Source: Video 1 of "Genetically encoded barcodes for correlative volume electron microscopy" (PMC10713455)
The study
The authors build EMcapsulins, genetically encoded protein nanospheres meant to be visible by electron microscopy. Some versions also carry a green fluorescent protein (eUnaG) and an anti-mCherry intrabody, and are tested in living cells with mCherry-tagged targets.

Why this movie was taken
It is the control without EMcapsulin. A prophase-arrested mouse oocyte (about 75 µm across, with a centred nucleus) was microinjected with mCherry-RAB11A mRNA only, left about 3 h to express it, and filmed by Airyscan. Left panel: green channel, at the same settings as the other videos; its label names the eUnaG EMcapsulin, but per the caption that mRNA was not injected. Middle: mCherry-RAB11A (magenta), a marker of recycling endosomes. Right: merge. There are 44 frames; the printed clock runs from 0.0 to 10.0 min, so about 14 s apart if evenly spaced. No scale bar is visible in the frames seen.

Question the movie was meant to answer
Without the EMcapsulin, what does the green channel show, and how are the mCherry-RAB11A structures distributed and how do they move?

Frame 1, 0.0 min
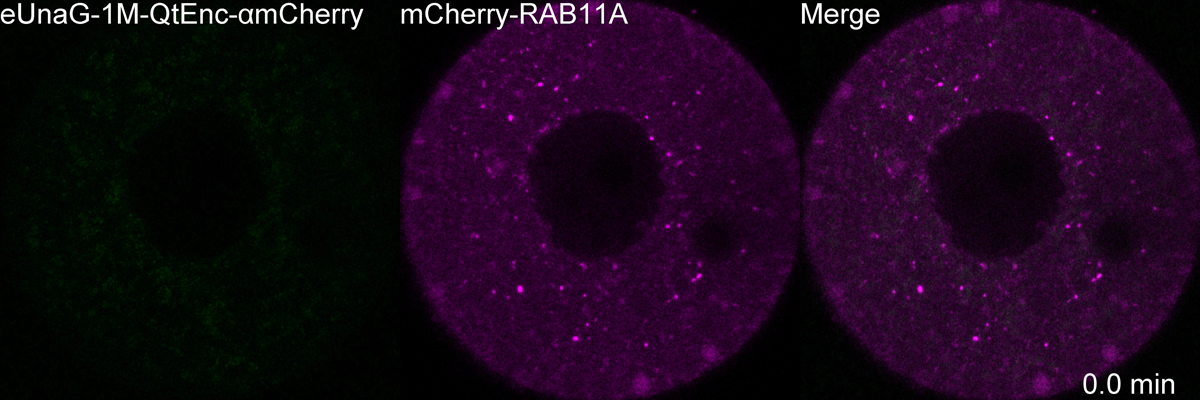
This fully grown mouse oocyte is held in prophase I, its large, intact nucleus still roughly centred, and it is carrying on membrane traffic. RAB11A is a small GTPase that cycles between a soluble GDP-bound form and a GTP-bound form on recycling endosomes, which return membrane and cargo to the cell surface. In earlier mouse oocyte work, the nucleators Spire and formin-2 built actin on RAB11 vesicles; their myosin V-driven active diffusion positioned the prophase nucleus, while long-range myosin Vb transport to the cortex was described at metaphase (PMC5021521).

Here mCherry-RAB11A marks many discrete puncta, densest within about 6 µm of the nuclear envelope and sparser toward the cortex. A few larger, softer patches lie near the cortex and one deeper beside the nucleus; these may be vesicle clusters. The haze between them is probably soluble RAB11A plus unresolved small vesicles. The nucleus excludes the marker, as does a smaller round body beside it, possibly a vacuole or inclusion.

With no EMcapsulin mRNA injected, the faint, grainy cytoplasmic signal in the green channel cannot be eUnaG. Most of it is probably autofluorescence, perhaps from mitochondrial flavins. The brightest RAB11A puncta carry a very faint green counterpart, probably mCherry bleed-through. The movie will show how the endosomes move without a multivalent mCherry binder that might crosslink them. One frame cannot yet show motion.

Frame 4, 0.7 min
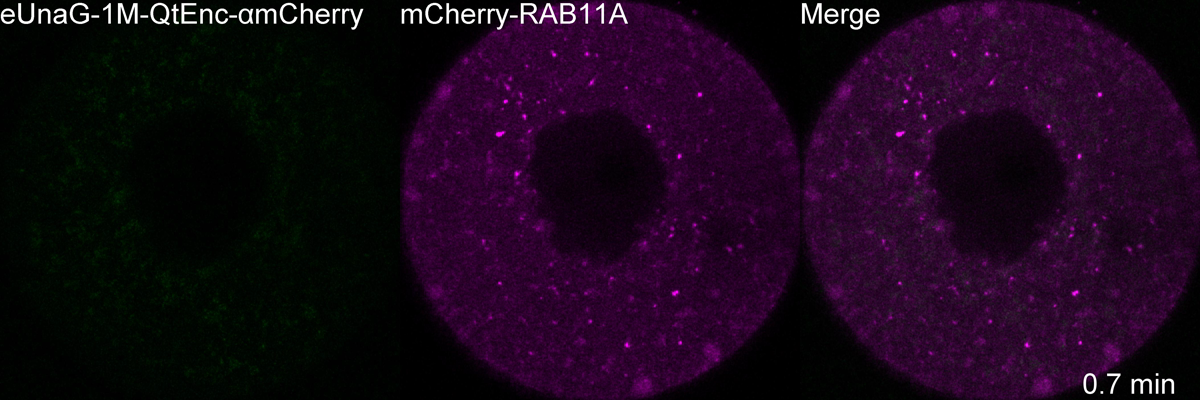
The oocyte's RAB11A endosomes are highly mobile. Most puncta sit at new positions within 0.7 min, and about half have no counterpart within 1.5 µm even from one 14 s frame to the next. They may have travelled along actin or microtubules, drifted with the stirred cytoplasm, or left the thin optical section. One bright punctum below the nucleus shifted only about 1.4 µm at first, then was dim or gone, while one at the nuclear edge stayed close to its place, so mobility varies. A short row of dots at 0.2 min suggests carriers sharing a track or a thin tubule. The softer cortical patches stay put, which fits anchored clusters rather than single carriers in transit.

The nuclear envelope is also flexing: its shallow lobes and dents change between frames while the nucleus stays roughly centred. In other mouse oocyte work, actin-based cytoplasmic stirring agitates the nucleus, and microtubules mainly damp it (PMC9424315); here the driver is untested. The smaller dark body beside the nucleus fades, probably as it leaves focus.

The green channel remains faint and grainy. A weak brightening at the brightest puncta is probably mCherry bleed-through, since no eUnaG was made.

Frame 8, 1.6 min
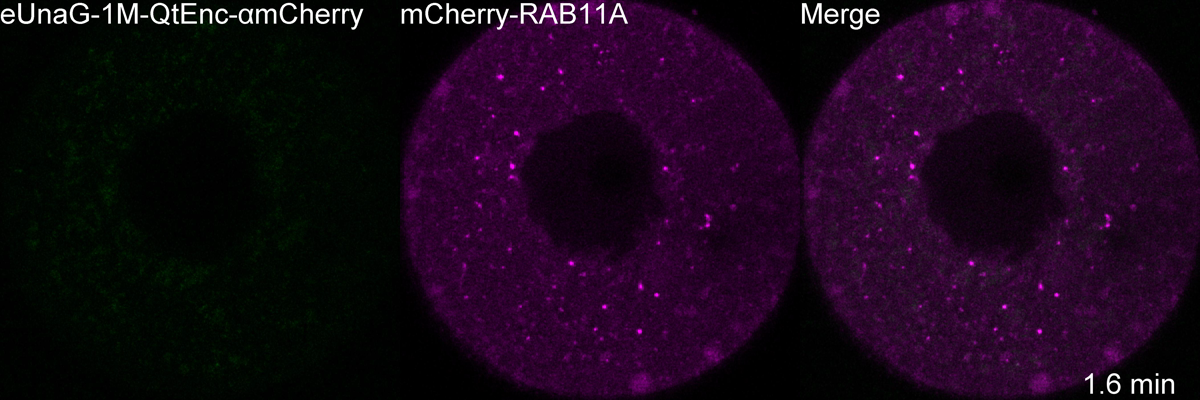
The cytoplasm keeps remodelling the oocyte's nuclear envelope locally without displacing the nucleus far from the centre. By 1.4 min a sharp indentation has formed on one flank, and it is shallower by 1.6 min. A second dent lower on the same side lasts several frames, then smooths out. Forces that rise and relax within tens of seconds probably push on a compliant envelope, consistent with active cytoplasmic stirring. A darker round zone inside the nucleus, probably the compact nucleolus, stays in place.

RAB11A endosomes keep redistributing, though some seem to pause. One stretch of the nuclear flank has held a bright punctum in every frame since 0.5 min, briefly joined by others at 1.4 min, which favours loose attachment there over chance passage, although successive arrivals remain possible. A close pair also appears near the smaller dark body at 1.4 and 1.6 min. The cortical patches persist.

The smaller dark body is still faintly visible, so it has not fully left focus. The green background stays faint, with only a weak echo of the brightest puncta.

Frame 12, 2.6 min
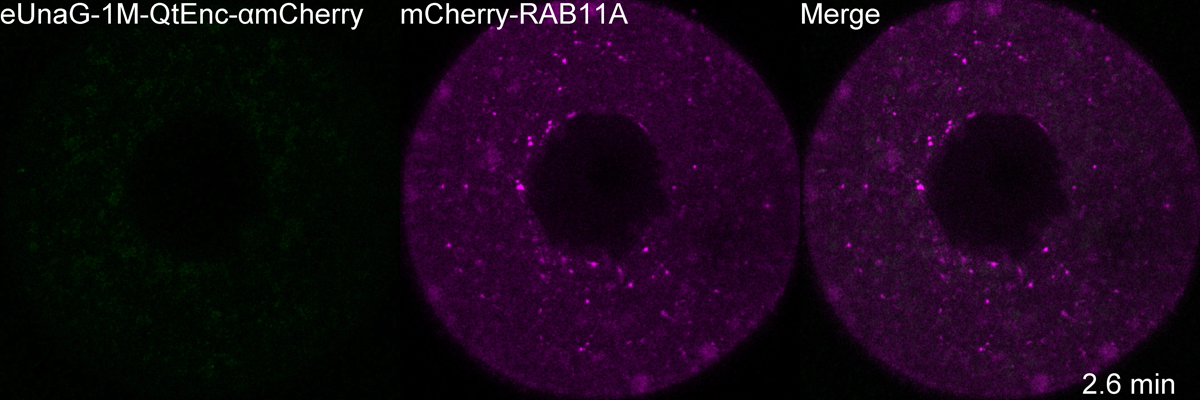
RAB11A endosomes are now more prominent along part of the oocyte's nuclear envelope, mostly on one flank. Several puncta line that flank by 2.1 min, and at 2.3 and 2.6 min short streaks lie along the envelope. The streaks could be endosomal tubules, rows of unresolved vesicles, or carriers moving during the scan. The small group that has sat beside the nucleus since 0.5 min stays at the same stretch, changing arrangement until it is a compact bright spot at 2.6 min. It shifts in and out with the local nuclear edge, as tethering to the envelope would produce, though flow carrying both is possible. In other cells, dynein gathers recycling endosomes at microtubule-organising centres; perinuclear microtubules could do this here, but neither is labelled.

Elsewhere carriers turn over quickly: the pair near the smaller dark body is gone by 1.9 min. The soft patch deeper in the cytoplasm, faint since the start, brightens around 2.1–2.3 min in nearly the same place, so such patches are not only cortical; it either gained vesicles or came into focus. The envelope keeps flexing, and the green channel gives only a faint echo of the brightest RAB11A puncta.

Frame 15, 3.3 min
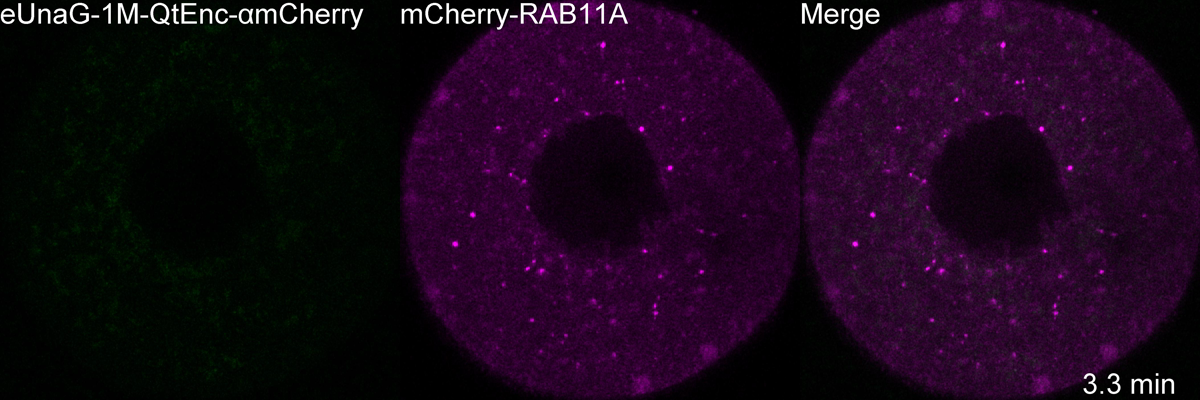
The oocyte's perinuclear RAB11A grouping proves temporary. The compact spot beside the nucleus stays through 3.0 min, ending about 2.5 min of occupation, but by 3.3 min only a short string of dimmer puncta remains there, and the row along that flank has thinned. Its endosomes probably undocked and dispersed, though leaving the optical section would look similar. Bright puncta now also sit along the opposite flank, so docking is not fixed to one site, which weakens the idea of a single stable organising centre.

Some carriers pause. A bright punctum deeper in the cytoplasm barely moves from 3.0 to 3.3 min, while a two-lobed body beneath the nucleus becomes several small puncta close by, suggesting a loose cluster separating. A streak there recurs at 2.6 and 2.8 min, favouring a tubule or aligned row over scan motion.

The deeper soft patch has faded after holding its place since the start, so it may be a confined cluster slipping out of the section; the cortical ones persist. The nuclear envelope turns more angular, its lower notch remaining. Green background is unchanged, apart from a faint counterpart at the brightest endosome beneath the nucleus at 3.0 min.

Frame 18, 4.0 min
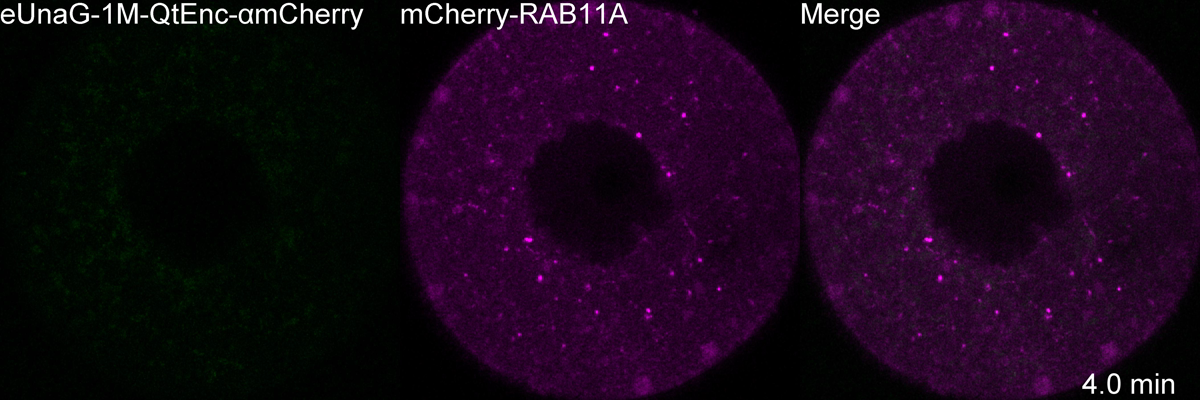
Some of the oocyte's RAB11A endosomes now look docked at the nuclear envelope. Two bright puncta on one flank keep nearly the same places from 3.3 to 4.0 min while most others turn over, so a lasting attachment is likelier than repeated arrivals. They could be held by motors on perinuclear microtubules or trapped in the actin mesh; neither is labelled.

Across the nucleus, the string of dim puncta is gone by 3.5 min. A loose group gathers beneath it by 3.7 min and thins again, and an elongated body at 4.0 min may be one that moved about 3 µm toward the envelope in 14 s, a plausible motor speed if it is the same one. Thin strings, including one near the smaller dark body at 4.0 min, suggest tubules or carriers sharing a track.

The envelope gains a second notch at 3.5 min that lasts to 4.0 min, so not every dent relaxes quickly. Cortical patches persist, and the deeper soft patch is returning at its old place by 4.0 min. The docked endosomes show a faint green counterpart, probably mCherry bleed-through, because it tracks how bright each endosome is.

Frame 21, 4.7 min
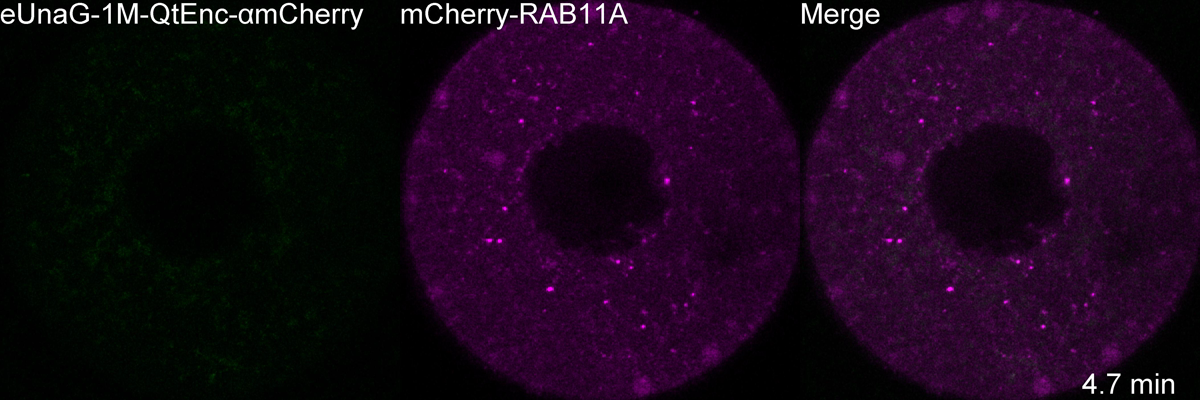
The oocyte's RAB11A endosomes turn out to be less firmly docked than I suggested. The two puncta held at one nuclear flank dim by 4.2 min and are gone at 4.4 min, then a bright one sits close to the lower site again at 4.7 min. That could be a new arrival at a reusable docking site or the same endosome leaving and re-entering the section, so the lasting attachment I favoured at 4.0 min is now less certain.

Below the nucleus, one bright endosome can be followed throughout, shifting roughly 1 µm per frame. This slow creep of about 0.1 µm/s fits carriage within moving cytoplasm better than a continuous motor run. A nearby pair, about 2 µm apart, shifts little from 4.4 to 4.7 min, perhaps because a common mesh or track holds both.

The deeper soft patch is brighter from 4.2 min, at the place where it was seen earlier. The nuclear envelope keeps reshaping, with its lower notch retained and faint RAB11A signal lying in it by 4.7 min. The green background stays faint, echoing only the brightest endosomes.

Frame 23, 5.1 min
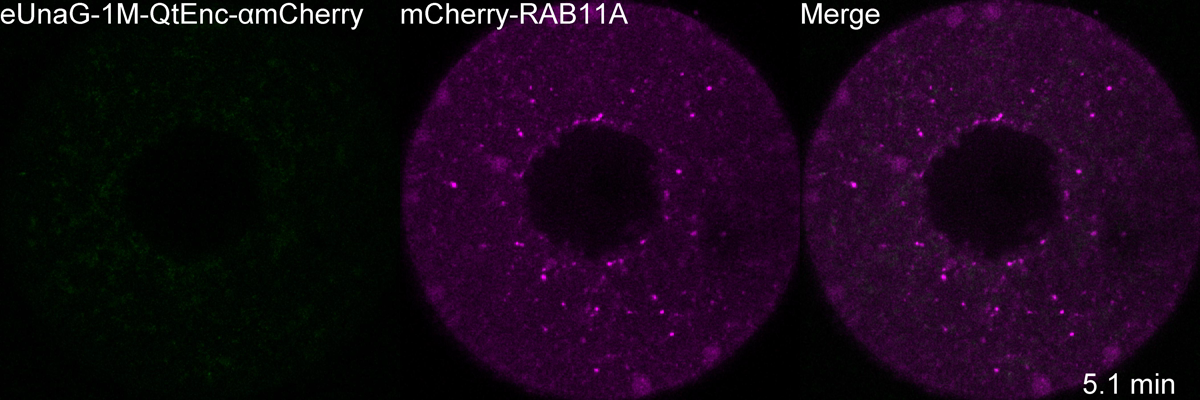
The oocyte's RAB11A endosomes are gathering along a new stretch of the nuclear envelope. A row of puncta appears along the upper pole by 4.9 min and becomes a brighter, partly continuous string by 5.1 min, so it is not a single-frame flicker. Carriers may be collecting on a perinuclear track, or a tubule may have come into the section. On one flank, the returned bright punctum becomes a short streak along the envelope, then dimmer spots, suggesting sliding or stretching parallel to it.

Smaller puncta at the mouth of the lower notch and on the opposite flank hold their places throughout, so some docking still looks likely. Two bright endosomes farther out shift only about 1 µm from 4.9 to 5.1 min, again fitting slow carriage. The endosome followed below the nucleus is lost at 4.9 min; a bright one nearby at 5.1 min may be it returning.

The long-lived lower notch finally relaxes, leaving the nucleus rounder there. Soft patches and green background are unchanged.

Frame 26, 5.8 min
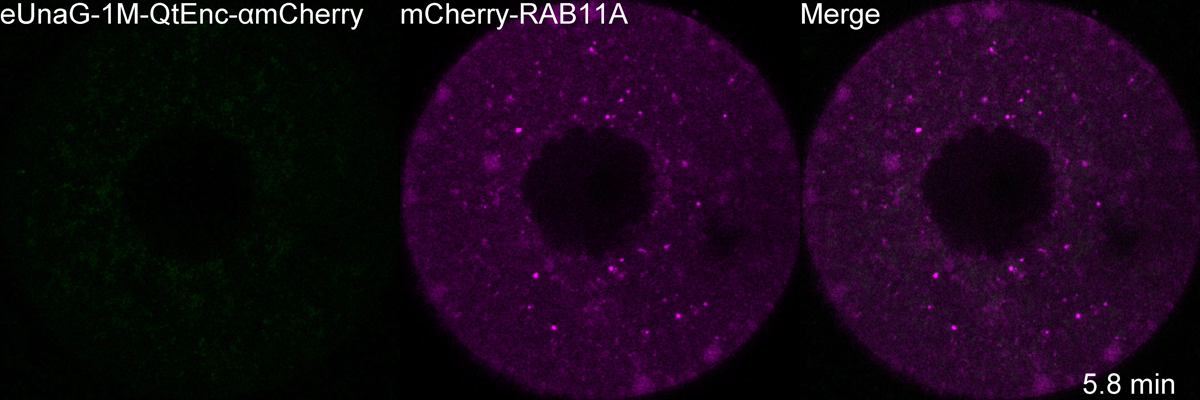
The row of RAB11A endosomes at the nucleus's upper pole breaks up. By 5.4 min it is reduced to two separate puncta, while another row brightens along the neighbouring flank. That row fades by 5.6 min, and one bright endosome stays about 2 µm off the pole to 5.8 min. The rows therefore look like transient alignments of carriers rather than lasting tubules, though passage through the section could contribute.

Some endosomes are truly slow. A close pair just beneath the nucleus and a bright endosome farther out both stay within about 1–2 µm for roughly 40 s, with the pair's spacing changing. They are probably loosely confined by cytoskeletal mesh or tethers. Because no EMcapsulin is present, brief clustering and slowed movement belong to this system's baseline.

The nuclear envelope reshapes again, with a small notch appearing at the upper pole by 5.6 min and deepening by 5.8 min. The deeper soft patch, back since about 4.0 min, still persists. The slow bright endosome has a faint green counterpart at 5.4 min, probably mCherry bleed-through; the rest of the green signal remains grainy background.

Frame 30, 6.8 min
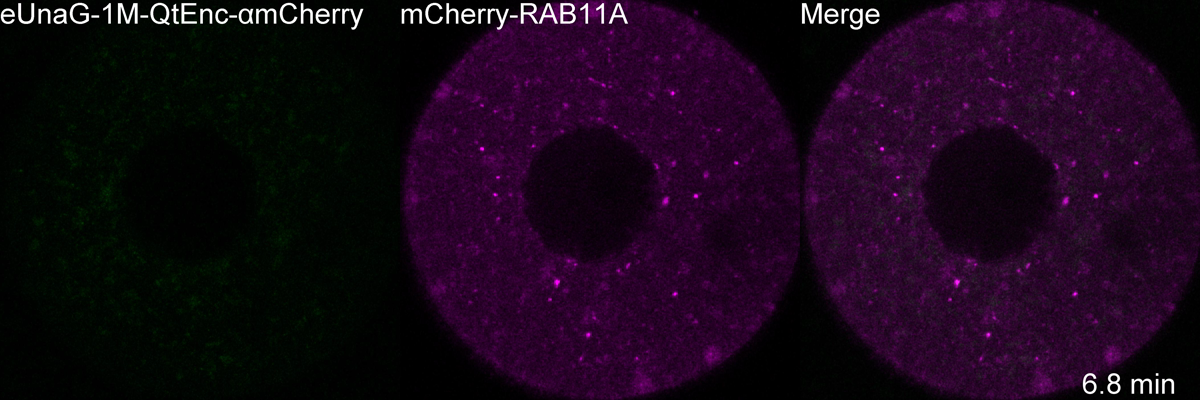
A RAB11A carrier now appears to move along the oocyte's nuclear envelope at the end of a thin thread. At 6.0 min a short thread beside the same flank points away from the nucleus. At 6.3 min a thread hugs the flank with a bright endosome at its tip. At 6.5 min that endosome, or a replacement, sits about 3 µm farther along and the thread reaches it, then the endosome stays put to 6.8 min while the thread shrinks to a remnant. The net rate of about 0.25 µm/s fits a motor pulling a membrane tubule, or vesicles strung along one track, so some alignments may be true tubules after all. Another string lies inward of a cortical patch at 6.8 min, direction unknown.

Confinement continues beneath the nucleus: two endosomes each shift only about 1 µm per frame until 6.5 min, then one irregular body remains by 6.8 min. It sits where the inner of the two had been, so loss of the other from the section is simpler than fusion.

The nuclear envelope smooths, losing its upper notch. The deeper soft patch fades by 6.8 min, while cortical ones persist. The brightest endosomes have a faint green counterpart, again probably mCherry bleed-through.

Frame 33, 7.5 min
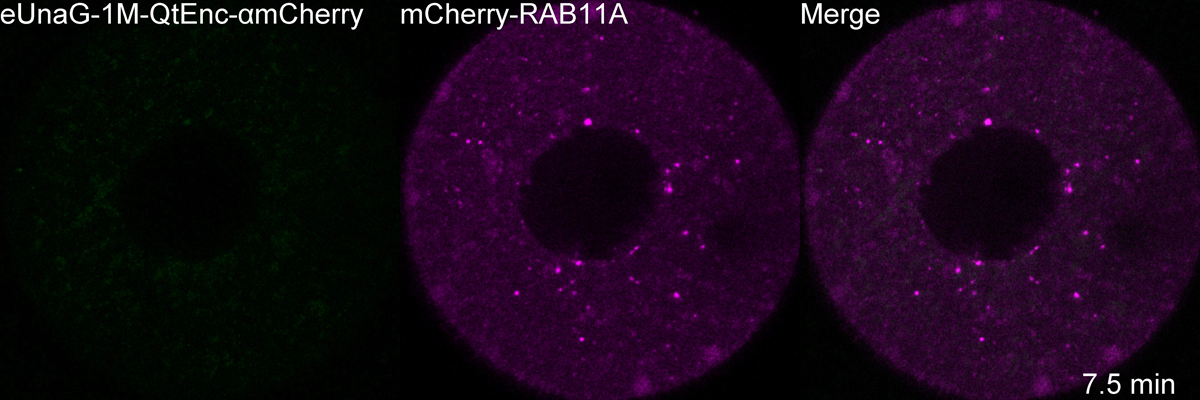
RAB11A endosomes gather at the oocyte's upper nuclear pole and appear to merge into one bright body. At 7.0 min a loose group lies about 3 µm off the envelope. By 7.2 min a single, brighter body lies closer in, and by 7.5 min it is about 1 µm from the envelope. An inward approach of roughly 0.1 µm/s could be slow cytoplasmic carriage or interrupted motor transport. Fusion, tight clustering or loss of neighbours from the section could each leave one body.

The flank site where the thread-borne carrier had stopped empties by 7.0 min, holds a dim elongated body at 7.2 min, and a bright one with two smaller companions at 7.5 min. This fits a reusable docking region, but the crowding of endosomes around the nucleus makes chance arrival a real alternative. Beneath the nucleus, the irregular body stays nearly in place until 7.2 min, so confinement persists.

The envelope keeps reshaping, with a flatter lower edge by 7.5 min. The deeper soft patch shows again at 7.2 min in its old place. The bright polar endosome has one of the clearest green counterparts so far. With no eUnaG present this is probably mCherry bleed-through, strongest where mCherry is brightest.

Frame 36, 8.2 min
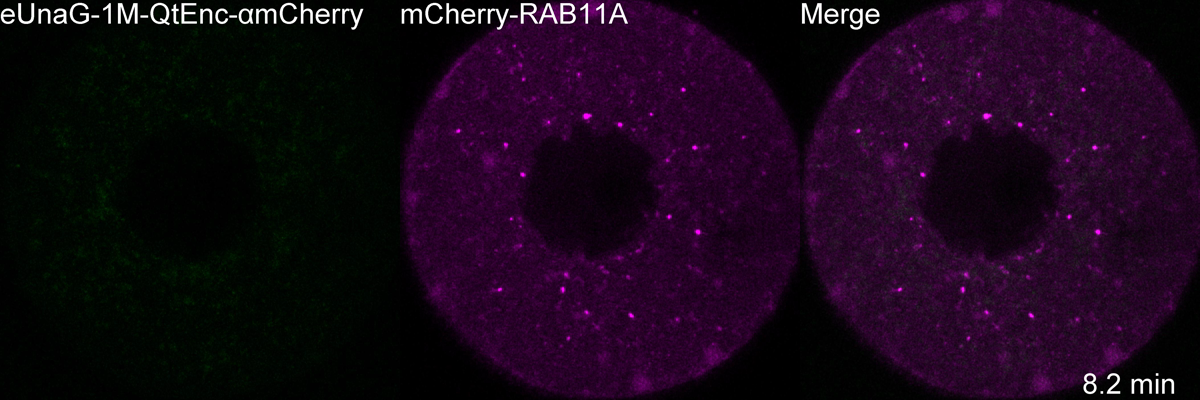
The oocyte's cytoplasm now crumples the nuclear envelope at several places at once. The envelope is fairly smooth along its upper pole at 7.7 min and flattens there by 7.9 min. By 8.2 min the pole carries several small dents, with faint RAB11A signal in at least one. Closely spaced dents suggest many small local pushes on a slack envelope, though the driver remains unmarked.

The bright polar endosome is missing at 7.7 min, smaller at 7.9 min and bright and two-lobed at 8.2 min. It may have left the section and returned, or been replaced. The two lobes make a cluster at least as likely as the merging I suggested at 7.5 min. The flank docking region dims and empties again by 8.2 min.

Other carriers stay confined: one near the smaller dark body barely moves from 7.9 to 8.2 min, while its companion disappears. A spot at the lower envelope keeps its place while changing between streak and compact body, then fades. The deeper soft patch persists. The green channel stays faint, but the polar endosome regains its weak green counterpart as it brightens, as mCherry bleed-through would.

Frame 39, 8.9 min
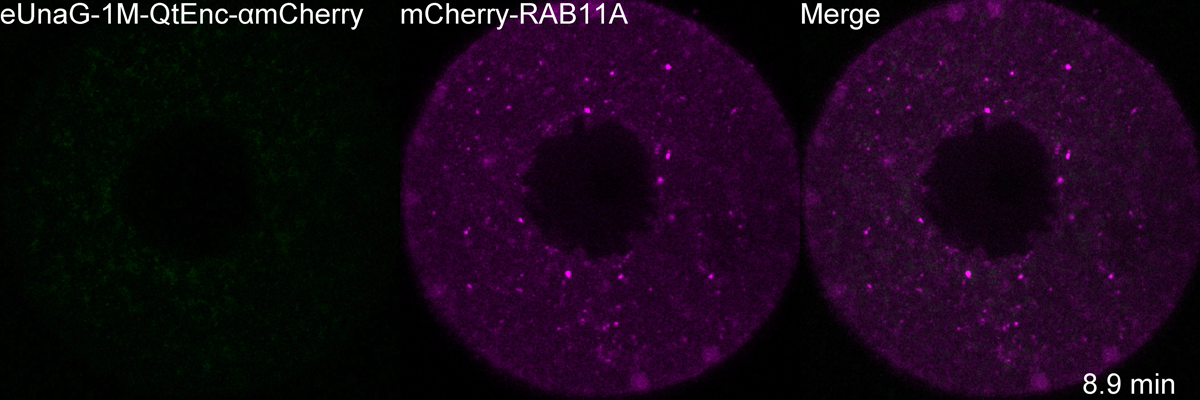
RAB11A endosomes are briefly held around much of the nuclear envelope. The polar endosome shifts by only about 1 µm over 40 s, going from two lobes to one compact body, while its two neighbours hold loosely until 8.6 min, then one is lost and the other gives way to dim specks. On one flank, two further sites brighten and stay filled from 8.4 to 8.9 min. Lower on that flank, a carrier probably moves about 2 µm to the envelope by 8.4 min, slides along it, and is gone by 8.9 min. Docking here seems to last tens of seconds.

The small polar dents do not all relax. Beside the polar endosome, a narrow nuclear lobe next to a notch persists and becomes finger-like by 8.9 min. Cytoskeletal motors may pull it outward, or neighbouring pushes may leave a ridge between them; contact with the endosome is not resolved. The lower envelope also becomes more stepped.

Cortical patches persist, while the deeper one dims at 8.6 min and is visible again at 8.9 min. The green background stays faint, with a weak counterpart at the brightest endosome beneath the nucleus.

